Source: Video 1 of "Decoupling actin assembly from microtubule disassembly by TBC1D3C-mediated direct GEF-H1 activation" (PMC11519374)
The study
The authors use human U2OS cells stably carrying a doxycycline-inducible (TetOn) TBC1D3C gene to ask what this hominoid-specific protein does to actin, microtubules and GEF-H1, an exchange factor for Rho GTPases.

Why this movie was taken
It is the actin channel of a live recording made after doxycycline was added to switch on wild-type TBC1D3C. Actin is labelled with SiR-actin, a live dye for filamentous actin, shown in red. The cells were also transfected with GFP-GEF-H1 and mCherry-tubulin, which are not shown here. Single panel; DeltaVision microscope, 60x oil objective, 37°C; images deconvolved and shown as maximum-intensity projections. The methods give one image every 30 min for 16 h; the printed clock reads 0 min in the first frame and 720 min in the last usable one. The exact delay between adding doxycycline and 0 min is not stated. The scale bar is probably 20 µm (given for the matching figure, not for the video).

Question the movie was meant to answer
Does the amount or arrangement of actin in these cells change over the hours after induction, and if so, how and when?

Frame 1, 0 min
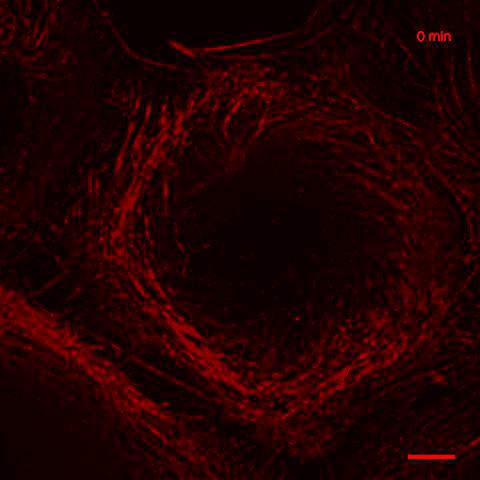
U2OS cells spread on a substrate and hold tension with contractile bundles of F-actin and myosin II. In other work, RhoA builds these bundles through ROCK, which activates myosin, and formins, which elongate filaments. GEF-H1 can switch RhoA on; it is inactive while bound to polymerized microtubules and acts when released [PMC7399486], so microtubule state can feed into actin. The experiment adds TBC1D3C, induced by doxycycline, and asks whether the actin network responds. SiR-actin reports filamentous actin only, so a change could reflect assembly, bundling or dye uptake.

At the start, the central cell has arranged many short, roughly parallel bundles into a ring around an actin-poor interior. That interior is the nucleus and the zone around it: the companion tubulin and GEF-H1 channels show a nucleus there, wrapped in microtubules and about three scale bars wide. A 20 µm bar would make it about 60 µm, so the bar is probably shorter. The same channels show that this cell carries the GFP-GEF-H1 and mCherry-tubulin, and its neighbours very little.

A neighbour at lower left carries a similar band, and thin, long fibres trace a concave edge at the top, as expected for peripheral bundles under tension. Because the delay after doxycycline is unknown, this is an early reference, not a proven uninduced state.

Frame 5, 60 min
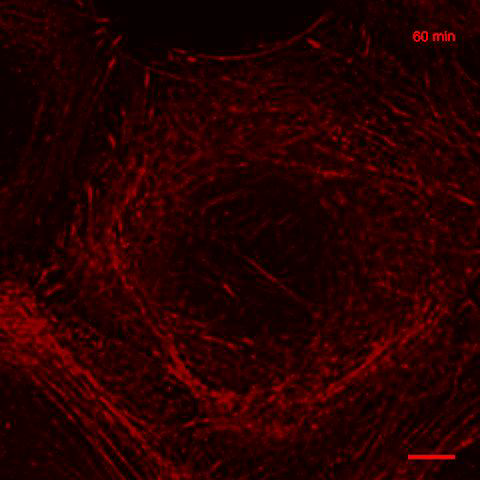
The cells rearrange their F-actin while the view settles closer to the substrate, so part of this change is probably not assembly. By 30 min the central cell has drawn its broad ring into a narrower band; in other U2OS cells, arcs fuse sideways as they flow inward [PMC4714978]. By 60 min that band is looser and dimmer along the upper and right flanks, a finer meshwork fills the surroundings, and short, isolated bundles cross the actin-poor zone. They lie over or under the nucleus; thin ventral bundles that assemble beneath the nucleus are known in U2OS cells [PMC7877910] and would fit.

The lower-left neighbour resolves its diffuse band into several long, parallel fibres, and short, thick streaks become prominent beside the upper cell-free gap, probably fibre ends at adhesions. Stronger ventral anchorage through RhoA could do this. However, the whole field steps between 45 and 60 min, signal above the gap level rises by about a fifth, and microtubules in the companion channel turn from a blurred central dome into a network reaching the cell edge. A lower focal plane or a flattening cell explains these together, so a TBC1D3C effect is not established.

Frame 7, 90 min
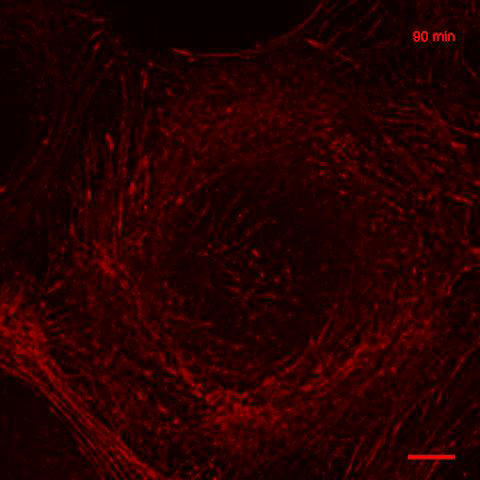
The central cell is taking its contractile ring apart into smaller pieces without clearly gaining F-actin. The fairly continuous band along its lower flanks has broken into short, staggered bundles and a diffuse patch at the bottom, as expected if arcs lose crosslinks or tension, or are severed and rebuilt. The long bundle across the nuclear zone has gone, and short rods and dots lie there instead.

Elsewhere the cells keep or strengthen aligned fibres, so this is not a general loss of contractility. Long parallel fibres now run along the upper-left flank toward the gap, and the lower-left neighbour has drawn its fibres into a tighter bundle, probably by myosin-driven lateral merging. The dim region beyond that bundle is not cell-free: its actin signal is well above that of the upper gap, so it is probably the neighbour's own actin-poor interior, and the bundle runs along the flank facing the central cell.

Local RhoA redistribution could explain this mixture, but so could ordinary turnover or a small focus change. A TBC1D3C effect remains unproven.

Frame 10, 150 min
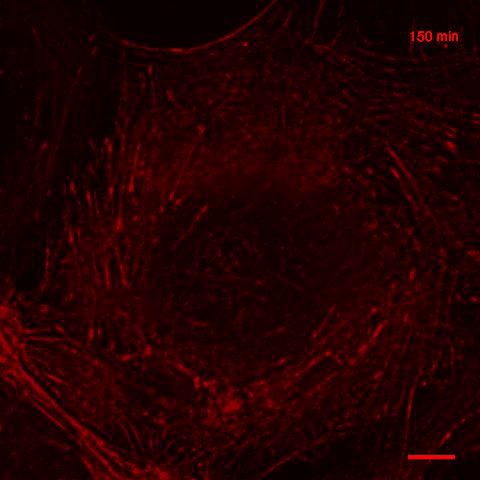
The cells are concentrating F-actin into tensed cables at their margins, while the central ring keeps remodelling with no clear gain in total. By 120 min the fibres along the lower-left edge have drawn into fewer, thicker cables, and by 150 min finer fibres fan from their upper end into the cell body. That suggests a shared anchorage, with myosin II probably merging filaments under load.

At the upper gap, the cells replace short, straight edge bundles with one smooth concave arc between 120 and 150 min. The gap also narrows from its right side, so a cell has probably spread or been pulled there. At lower right, a dark region widens between fibres, perhaps through local retraction or thinning.

The ring sharpened along its right flank by 120 min, then loosened again, so the breakup I described at 90 min is turnover rather than steady dismantling. Local RhoA activity could favour these cables, but ordinary shape change suffices, and a TBC1D3C effect remains unproven.

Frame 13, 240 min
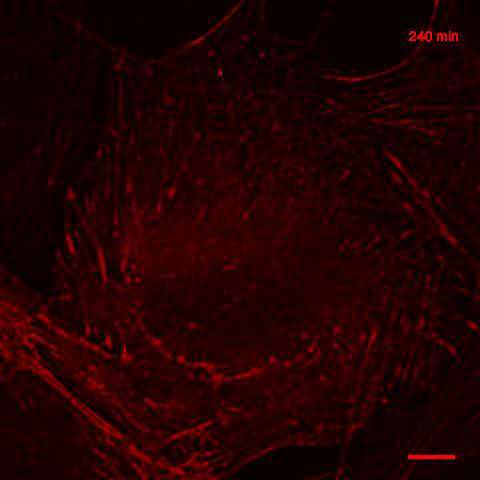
The central cell is spreading a diffuse F-actin layer across its nuclear zone while it draws scattered bundles into fewer continuous arcs, with little change in total signal. From 150 to 240 min the layer's edge advances from the upper side of the actin-poor zone by about one and a half scale bars, and signal there rises by about two thirds. A cortical meshwork extending over or under the nucleus would do this, as would the nucleus moving away toward the lower side. By 180 min the patchy lower flank of the ring begins to resolve into a thin line, which becomes a nearly continuous arc by 210-240 min, probably as myosin II aligns and merges short bundles.

Along the left flank, fibres lengthen by 180 min and then partly fade, while thick foci at their lower ends stay in place, as expected if adhesions outlast the fibres they anchor. An oblique fibre beside these foci probably marks the border with the lower-left neighbour.

The first upper gap narrows further by 180 min and then holds, while a second gap opens at upper right by 210 min and gains a smooth edge arc by 240 min. Another concave edge develops at the bottom. Rising contractility through RhoA would fit, but so would migration; a TBC1D3C effect remains unproven.

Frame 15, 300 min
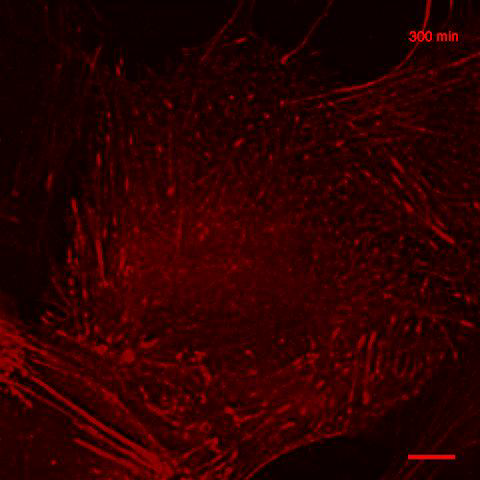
The central cell breaks down its lower arc and fills the zone beneath it with short, thick bundles, while the diffuse layer spreads over most of the nuclear zone. By 270 min the arc is in crooked pieces, and by 300 min curled segments and loops lie among many rods, as might happen when actomyosin bundles lose end anchorage and buckle. The consolidation into a continuous arc was therefore temporary.

The lower-left cell keeps its load-bearing cables: they thicken by 270 min and then resolve into several straight, parallel fibres, while a compact actin focus grows near the border with the central cell.

At the upper-left gap, the smooth edge arc fragments and leaves a ragged margin with thin strands reaching across the gap, probably retraction fibres or cell-cell tethers. The upper-right edge fibre lengthens.

F-actin signal is now clearly higher: above the gap level it is about a quarter stronger across the field than at 240 min, and nearly half stronger over the nucleus. Most of the rise comes in one 30-min interval and nearly every cell shares it, so dye, focus or image processing could account for much of it. RhoA activation could contribute, but a TBC1D3C effect remains unproven.

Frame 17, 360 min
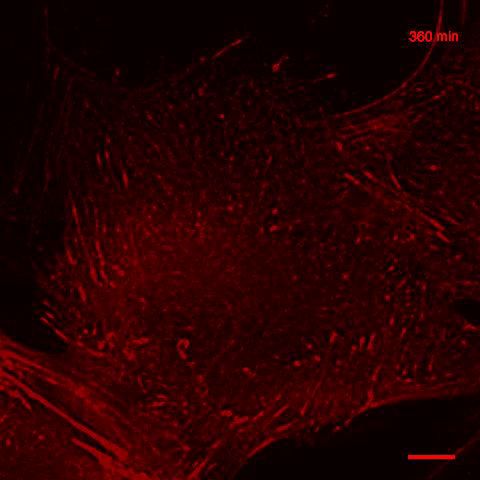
The central cell and its lower-left neighbour pull apart along their border while the central cell's internal bundles become shorter and sparser. At 300 min the neighbour's cables reach the central cell's left flank; by 330 min a small cell-free wedge lies between them, and by 360 min it has widened as the upper cables shift away. The flank keeps short, splayed bundles facing the wedge, probably remaining anchorages.

The strands across the upper gap persist to 330 min. By 360 min only an oblique streak and a few stubs remain beyond a lower, concave margin, which fits tethers that detached or thinned below detection. Along the bottom, the cell replaces its ragged lower-right margin with a smooth, tensed edge cable as the cell-free space widens.

Under the interior, the cell loses most of the curled segments; one small hook survives from 330 min, probably a remnant of a buckled bundle. The diffuse layer now covers the whole nuclear zone.

The rise seen at 300 min partly falls back in the central cell, but the lower-left cell's interior keeps gaining, by about 70% since 300 min, so the response differs between cells. Contractility through RhoA could drive the separation, but migration would also fit.

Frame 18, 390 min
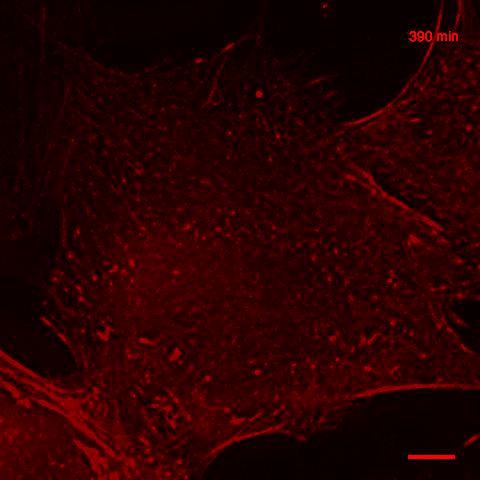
The central cell is losing aligned bundles from its interior while cables become prominent at its margins and borders. Along the left flank, the splayed parallel bundles present at 360 min are reduced to scattered dots and short stubs, probably because the fibres disassembled or lost tension, although a small focus shift could also hide them. The surviving hook has become a compact clump.

Along the bottom, the cell forms a second smooth concave arc, and the lower-right edge cable straightens and shifts inward, as expected when myosin II tightens fibres between anchored points. At upper right, separate oblique bundles become a nearly continuous line beside a dark strip, probably a cell border under load. The wedge between the left flank and the lower-left neighbour deepens, and that neighbour's cables now converge on a dense node beside the central cell, suggesting a shared anchorage where the two cells still touch.

The upper margin has edged outward again, and one thin strand again crosses the upper gap, so at least one tether survived or re-formed. The central cell shows no gain in F-actin, but the lower-left cell's interior signal rises by about another quarter. Local RhoA activity or ordinary migration could explain the redistribution.

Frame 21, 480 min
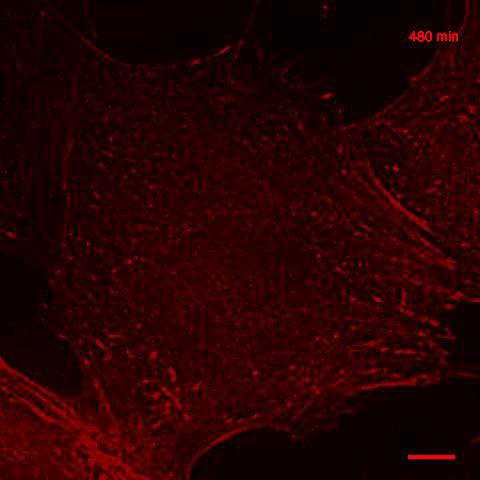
The central cell is rebuilding aligned contractile bundles in its right flank, so the loss of interior bundles I described at 390 min was neither general nor lasting. Short rods gather there by 420 min, and by 480 min many lie roughly parallel, converging on a narrowed tip between two cell-free spaces. The right-hand gap widens and the lower-right edge cable shortens, leaving a thin strand beyond the tip, probably a tether or retraction fibre. Pulling between fewer anchorages would align bundles this way, with myosin II merging them.

Longer parallel fibres also form along the upper-right border. The upper margin becomes a smooth arc again, while the neighbour's once-continuous edge cable thins and turns ragged from 450 min. At lower left, the edge fibre persists to 450 min and then largely disappears as the gap deepens.

The interior haze is no stronger, so this looks like redistribution rather than net gain. Local RhoA activation or shape-driven tension could explain it.

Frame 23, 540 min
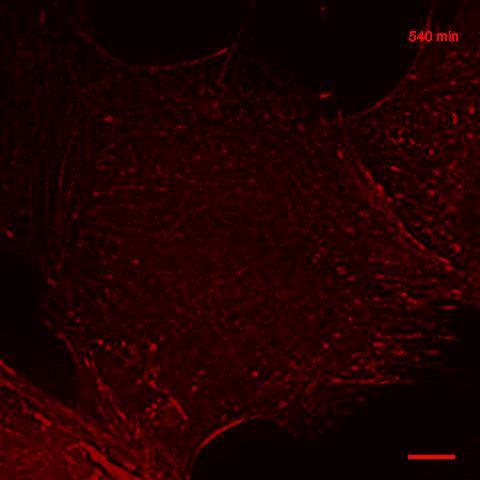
The central cell is reorganising its right flank from a tapered, pulled-in tip into a blunter margin, without gaining F-actin. The bundles that converged on the tip become short and staggered but nearly parallel by 540 min, ending separately near the right-hand gap, while the strand beyond the tip fades. This fits tension spread over many small anchorages instead of one, probably after the tether released.

Along the upper-right border, the parallel fibres splay by 510 min and are reduced to one thin, beaded line by 540 min. They may have merged under myosin pull or partly disassembled. The neighbour there extends into the upper-right gap while keeping a concave edge cable.

The central cell loses the curled segments on its upper margin, and the lower-left cell's dense node disperses as its cables thin, though a thick bundle remains deeper inside. Interior haze is weaker by 540 min, so fewer filaments are possible, but focus or dye loss could contribute. A sustained RhoA-driven rise in actin is not apparent.

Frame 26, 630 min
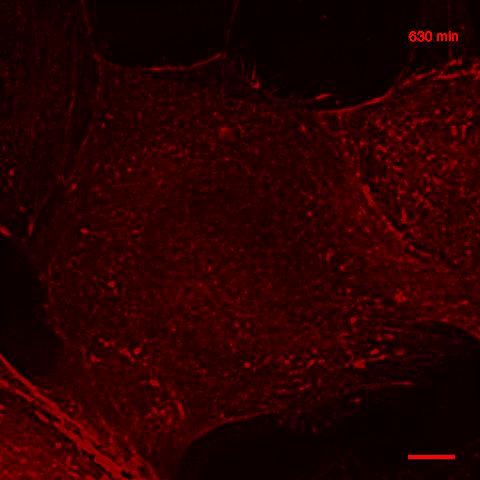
The upper-right neighbour pulls back its upper edge and gathers actin along the new margin. The edge is little changed at 570 min, but by 600 min it has dropped toward the cell body and carries a thick band of F-actin. By 630 min that band has loosened into several strands, and faint threads cross the vacated space, probably retraction fibres. A lost anchorage followed by myosin-driven recoil would fit this jump within one 30-min interval, reversing the extension I described at 540 min.

At the same time, a diffuse actin sheet below the upper-right border spreads into the right-hand gap, which loses more than half its area by 630 min. The central cell's neighbouring flank briefly lengthens its parallel bundles by 570 min, then loses them; by 630 min short clumps lie farther in, with faint streaks left outside, as expected if the flank withdrew or thinned. The lower-left cell's cables become straighter and more parallel.

The central cell's haze regains its earlier level, so the dip at 540 min was not sustained filament loss. The upper-right neighbour's interior goes further, about a quarter above its 510 min level. Contraction may have concentrated its cortex; RhoA-driven assembly or dye uptake would also fit.

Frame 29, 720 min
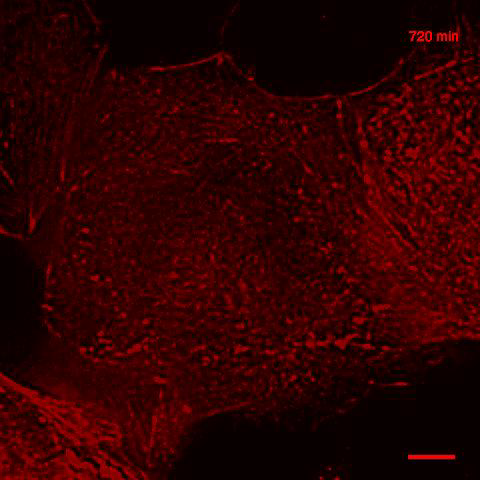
The cells end the recording with a denser cortical F-actin meshwork and fewer prominent cables. At the lower left, the thick parallel cables thin by 690 min and give way by 720 min to shorter, wavy strands in a broad mesh, as expected if bundles lose tension or crosslinks. A smooth veil of faint F-actin fills much of the wedge between this cell and the central cell from 660 min, probably a thin lamella. Around the upper-right gap, the edge pieces join into a smooth concave arc by 690 min, which fits tension shared between fixed anchorages.

Diffuse F-actin grows stronger below the upper-right border, perhaps in overlapping lamellae, and the margin beneath it all but closes the right-hand gap by 660 min. The central cell gathers short bundles into a row along its lower right flank.

Signal rises by 660 min, dips at 690 min and rises again by 720 min; overall, the upper-right and central cells gain about a third and a quarter. This continues a rise under way before 630 min, so it is not a single-frame step, although the dip shared by all cells shows that focus or processing adds to it. Added assembly through RhoA would fit, but SiR-actin can enter cells over hours [PMC12684325]. Without an uninduced control, neither the reorganisation nor the late gain can be assigned to TBC1D3C.

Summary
U2OS cells carry tension in F-actin bundles pulled by myosin II and anchored at adhesions. In other work, GEF-H1 released from microtubules activates RhoA, which promotes such bundles. At 0 min the central cell, the one carrying GFP-GEF-H1 and tagged tubulin, has thick bundles ringing its actin-poor nuclear zone. By 60-150 min much of this ring is in short pieces, while the lower-left neighbour's cables tighten and a smooth arc forms at the upper gap; the early part coincides with a focus or cell-height change also seen in the companion tubulin channel. From 150 to 360 min a diffuse F-actin layer spreads steadily across the nuclear zone, and a lower arc forms by 240 min, then breaks into rods and curled segments by 300 min. From 330 to 480 min the central and lower-left cells part along their border, cell-free spaces widen and concave edge cables form. The upper-right neighbour pulls back abruptly by 600 min. By 720 min meshwork and short bundles replace the ring, and neighbours show denser meshwork. RhoA, myosin and adhesions were not imaged, so their roles are inferred.

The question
The movie answers partly. Arrangement clearly changes: the central cell's thick ring at 0 min is fragmented by 150 min and gives way to meshwork between 150 and 360 min, while smooth edge arcs form and re-form. Change is continual, with reversals and no single onset. Measured above the cell-free gaps, F-actin signal across the field is no higher at 240-270 min than at 0, peaks at 330 min, falls below its starting level by 540 min and climbs again by 720 min to about 1.4 times the start. Cells differ: the lower-left cell's interior rises about fivefold from 270 min to the end, the upper-right cell's nearly doubles from 540 to 720 min, and the central cell gains about half in that last period. Apparent F-actin therefore does rise late. True filament amount remains uncertain, because SiR-actin labels slowly (half-time about 111 min in HeLa cells) and can itself thicken stress fibres [PMC12684325], and focus and processing vary between frames. None of this can be assigned to TBC1D3C: there is no uninduced control, the doxycycline delay is unknown, and the introduced GEF-H1 may itself alter actin.

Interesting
1. The strongest gains occur in neighbours that show little GFP-GEF-H1, so extra GEF-H1 cannot explain them. Unequal TBC1D3C, dye uptake or cell height could. Confident in the difference, unsure of its cause. Compare F-actin per cell with TBC1D3C and GEF-H1 levels, using phalloidin and full z-stacks, with and without doxycycline.

2. The diffuse actin layer crosses the central cell's nuclear zone at about half a scale bar per 30 min. It may be ventral cortex growing beneath the nucleus, or the nucleus moving off. Confident in the advance, unsure of the mechanism. Image z-stacks with a nuclear marker every few minutes.

3. Concave edge arcs repeatedly re-form while interior bundles break up and curl, so margins may keep tension through separate regulation, or geometry alone may align filaments there. Fairly confident in the pattern, unsure of the cause; dye-stabilised filaments could add to the curls. Combine a RhoA sensor, laser cutting and ROCK inhibition, with and without doxycycline, and repeat with another actin probe.

